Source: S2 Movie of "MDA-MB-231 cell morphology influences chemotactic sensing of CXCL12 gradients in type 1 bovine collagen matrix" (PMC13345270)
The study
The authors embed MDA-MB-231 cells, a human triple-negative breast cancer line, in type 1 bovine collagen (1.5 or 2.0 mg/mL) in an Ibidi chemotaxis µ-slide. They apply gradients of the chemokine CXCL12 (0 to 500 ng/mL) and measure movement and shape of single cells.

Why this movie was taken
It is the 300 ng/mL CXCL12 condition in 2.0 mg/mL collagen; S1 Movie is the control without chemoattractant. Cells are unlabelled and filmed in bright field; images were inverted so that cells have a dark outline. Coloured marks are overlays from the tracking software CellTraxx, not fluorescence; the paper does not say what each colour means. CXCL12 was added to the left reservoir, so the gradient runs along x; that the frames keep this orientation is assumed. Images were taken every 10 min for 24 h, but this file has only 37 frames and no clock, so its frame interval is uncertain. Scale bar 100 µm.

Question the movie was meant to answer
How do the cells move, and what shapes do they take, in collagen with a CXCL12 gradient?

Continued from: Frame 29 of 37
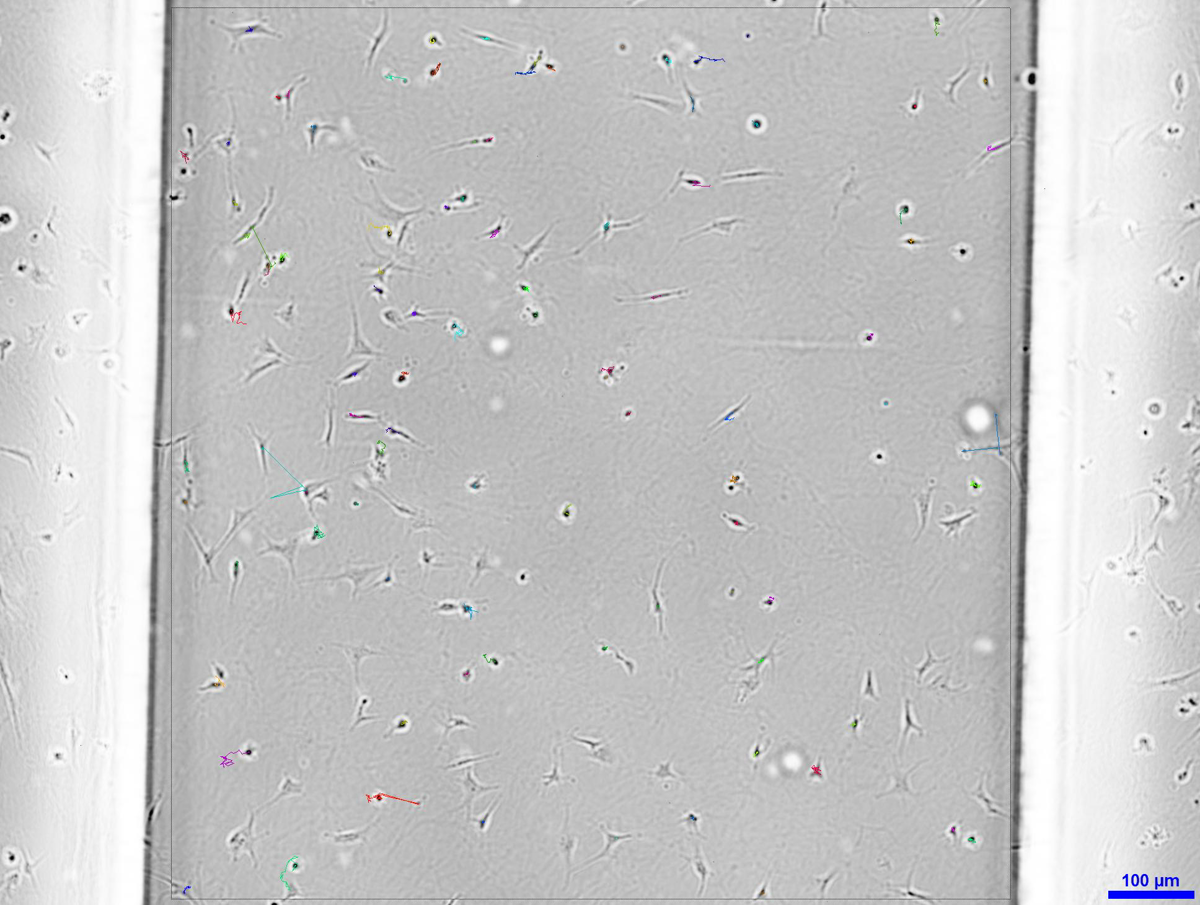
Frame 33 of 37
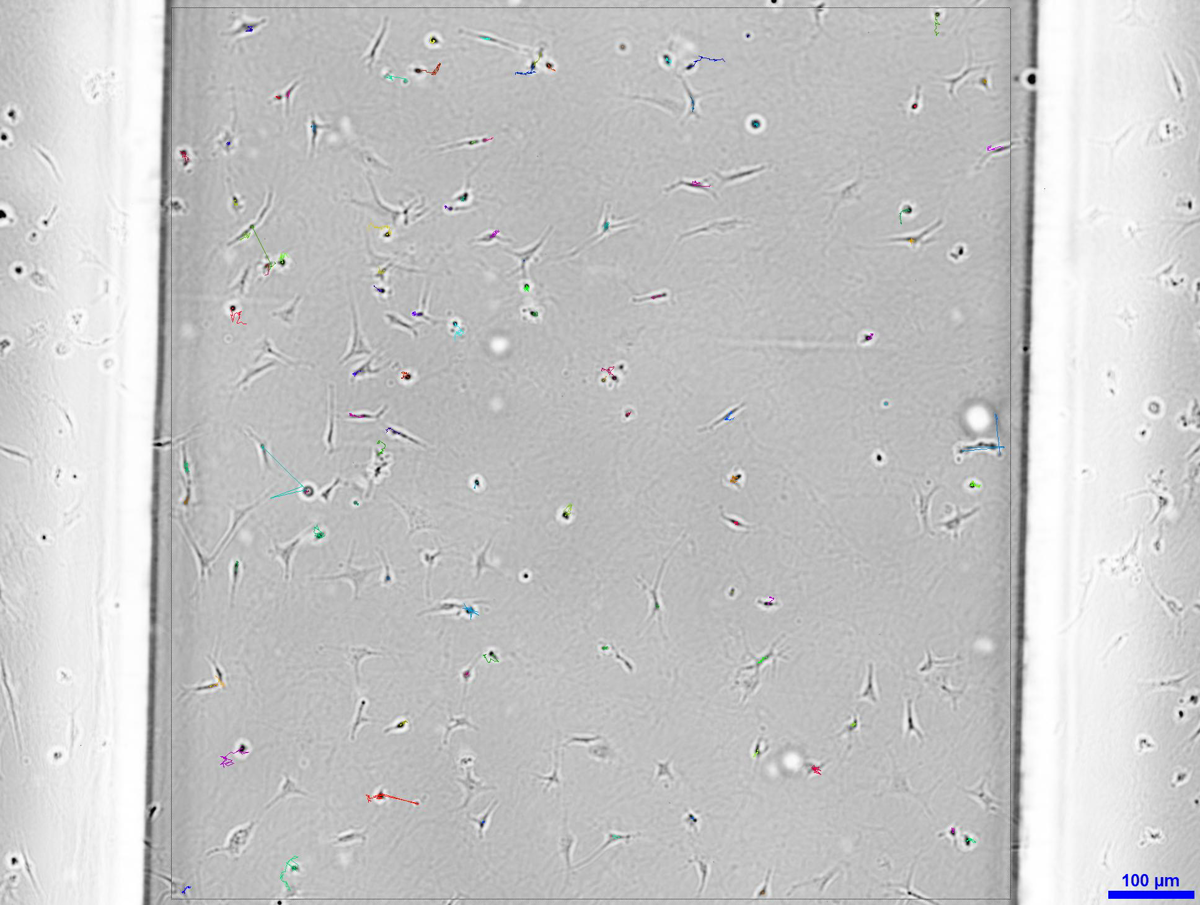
The cells still switch between anchored and released states, and release can be abrupt: a long spindle in the upper centre shortened to about half its length within one frame, with its middle staying put. Probably adhesions at both ends gave way and myosin drew in the tips. A thin spindle below and left of the centre did something more drastic, breaking up within one frame into a small cluster of round bodies. That is more like apoptotic fragmentation than retraction, although no death marker is present.

The two daughters in the lower left behave oppositely, each spreading along its own axis into a long, forked process, so regaining grip on collagen takes only a few frames after division.

On the left, a branched cell lost its arms within about two frames and is now smooth and round, apart from the small angular neighbour it had overlapped. It now resembles the lower-left cell before it divided, so mitotic rounding is a good candidate; no daughters are visible. Just below and right of it, a spindle broadened into a faint, many-armed star, while a compact cell in the upper right stretched into a long spindle with a forked end, roughly along the assumed gradient. Other long axes lie across it.

In the upper left, a compact cell elongated and shifted roughly 15–20 µm toward the assumed CXCL12 source. Most others stayed in place, so one such step does not establish chemotaxis.

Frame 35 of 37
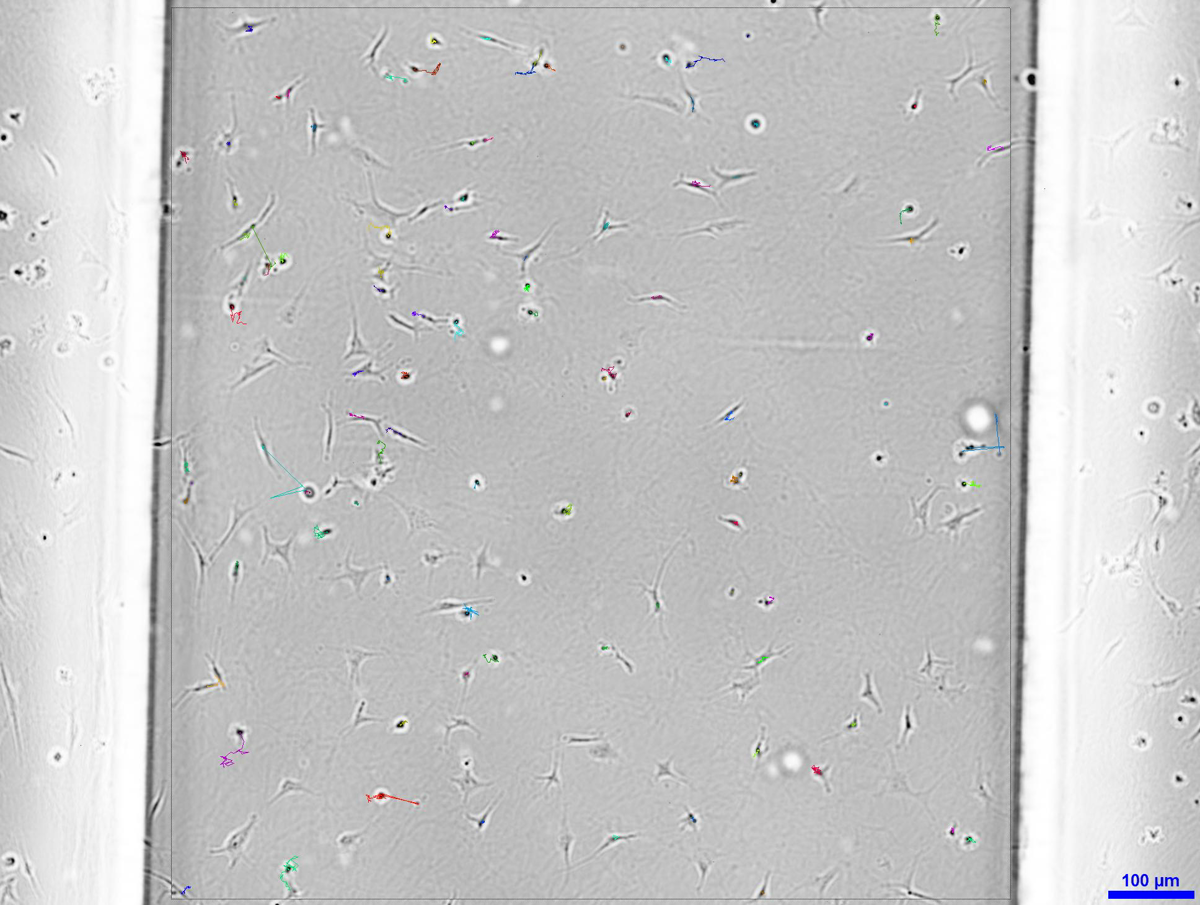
The cells keep redistributing their grip on collagen, and what little travel results points in several directions. Left of centre, an elongated, branched cell contracted and then put out four arms, all within two frames. Probably new adhesions on other fibres replaced one dominant axis of tension with several competing ones. At the right edge of the gel, a beaded spindle went on shortening from its outer end, frame by frame, gathering against a compact cell on the side nearer the assumed CXCL12 source, as if the outer end had lost grip.

Other moves disagree with that direction: in the upper left, a dark-bodied cell rounded up for one frame, then stretched into a spindle about 20 µm farther from the source, while a compact cell in the lower left moved a similar distance across the gradient.

The two daughters in the lower left stay spread and still lie close together at their inner ends. The fragmented spindle near them has condensed into a small dark body and has not spread again, which supports death rather than a passing retraction. The round cell on the left remains round and undivided; its angular neighbour has stretched away from it.

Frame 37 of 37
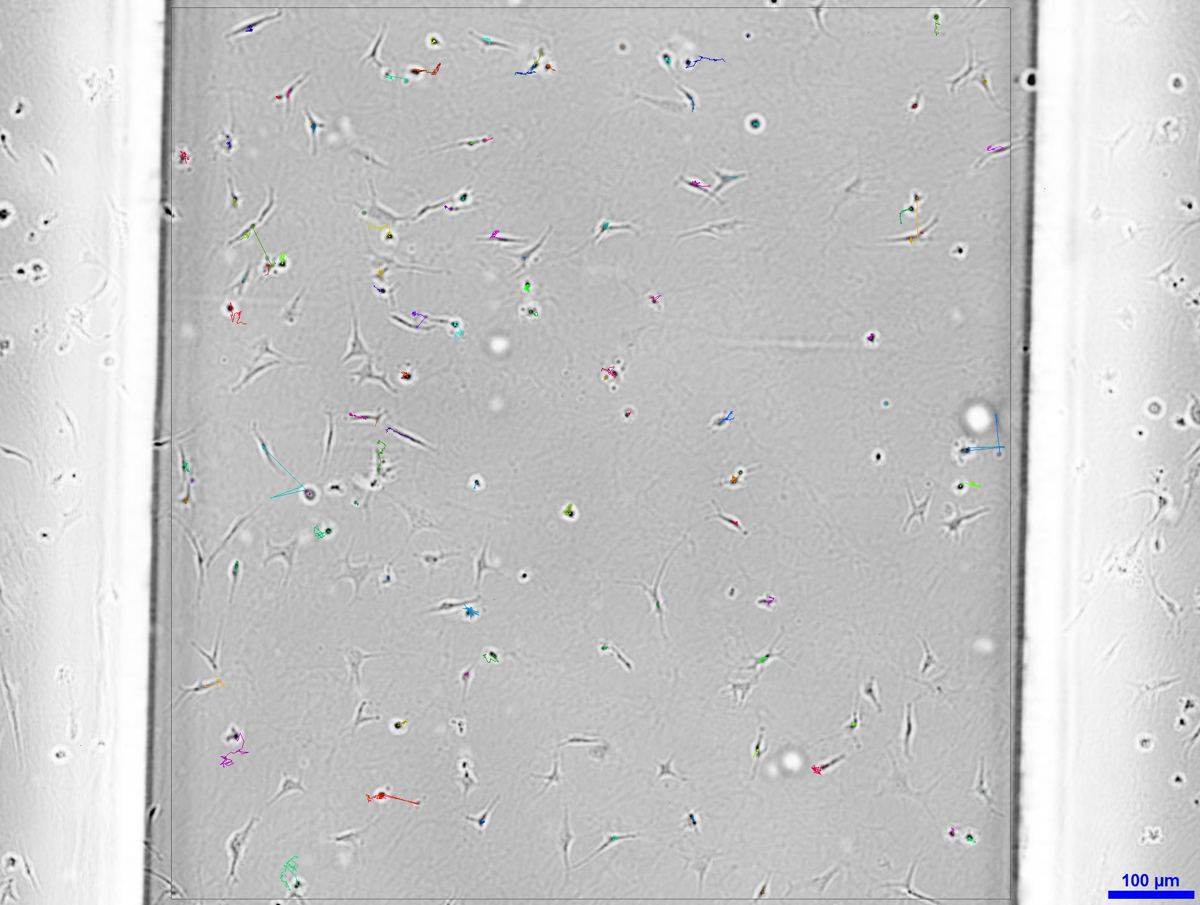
Cells end the movie still swapping shapes faster than they travel, and some appear to die. Below and left of the centre, a small star-shaped cell broke within one frame into several small round bodies, next to the spindle that had fragmented earlier; daughters of a division would be two and of similar size, so apoptotic fragmentation fits better. A spindle in the upper centre collapsed just as fast, almost in place, into a dark body ringed by smaller ones. That could be retraction with blebbing or the same kind of death; no marker separates them.

Other cells keep spreading: a compact cell in the lower right stretched into a spindle, and the two daughters in the lower left have drawn their inner ends apart, one of them now Y-shaped. The round cell on the left is unchanged, and its angular neighbour has compacted again.

One spindle right of centre rounded up and ended about 15 µm nearer the assumed CXCL12 source, a shift that retraction alone could produce. Pooled over about 100 cells that could be followed through at least half the movie, the mean net shift along the gradient is within about 3 µm of zero and not toward the source, much as in the control. The movie shows persistent plasticity with little net travel and no detectable attraction.

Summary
MDA-MB-231 cells move through collagen by pushing out actin-driven protrusions, gripping fibres through integrins and pulling with myosin; travel requires one end to hold while the other lets go. CXCL12 could bias this cycle through CXCR4, but neither signalling nor adhesion is labelled here. At frame 1 about 60% of cells are round. By frame 9 this has fallen to roughly a third, and the share of clearly elongated cells then keeps rising, from about 13% at frame 1 to 22% at frame 9 and about 40% at frame 37. Single cells stretch, branch, lose arms or collapse, often within one to three frames, while their bodies stay nearly in place. The central cell went from star to spindle (frames 14–19), bent (24) and compacted (25, then from 27). Probably adhesions form and fail at several ends without a lasting front and rear. One cell rounded up, divided (26–27) and its daughters spread again. Several others broke into small bodies. A 24 h recording every 10 min gives 145 images, and every fourth makes exactly 37, so one frame is probably 40 min and most early spreading took about 5 h.

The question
For shape, the answer is clear: cells shift from mostly round to a mixture of round, spindle and branched forms (frames 1, 9, 19), and these remain interchangeable to the end (33, 37). S1 Movie, without chemokine, also starts mostly round and becomes mixed, so CXCL12 is not required for spreading. Elongated cells were more frequent at the end here than in the control (about 40% against under 20%), but focus and contrast differ and it is one movie each. For movement, cells made local, irregular shifts, with a median net displacement of about 8–13 µm (control about 7–8 µm). Steps of roughly 10–30 µm went toward the assumed source (24, 33), away from it (29, 35) and across the gradient (35). The pooled mean shift was within about 3 µm of zero and not toward the source. A weak bias, elongated cells that are hard to follow, and movement in depth could escape this. In another 3D collagen device these cells did move up CXCL12 gradients (PMC3711811), so the lack of attraction here need not be general. Long straight tracks are probably linking errors.

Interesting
1. Some cells look round and almost stationary throughout, for example near the top, while neighbours spread. They also occur in the control, so a failure to sense CXCL12 is not needed to explain them; they could be dead, low in integrins or confined by dense collagen. I am fairly sure of the pattern, not of the cause. Test with a viability dye, integrin staining and reflection imaging of fibres.

2. Elongation is less complete in the control, while cells beside the gel here also elongate (frames 1, 19, 37). CXCL12 might prolong elongation without steering it. Low confidence. Test with replicate movies, uniform CXCL12 and a CXCR4 antagonist such as AMD3100.

3. The lower-left cell was a smooth sphere for about twelve frames (14–25) before dividing, about 8 h at 40 min per frame, far longer than mitosis usually lasts. Another on the left has been smooth and round since about frame 32, and one in the upper right since about 27, both undivided at 37. Fairly sure of the division, less of a mitotic delay. Test with a histone reporter and the full 10-min recording.

4. Below and left of centre, two neighbouring cells broke abruptly into small round bodies (33 and 36) and had not re-spread by the last frame, as in apoptosis. Moderately sure. Test with a caspase sensor.

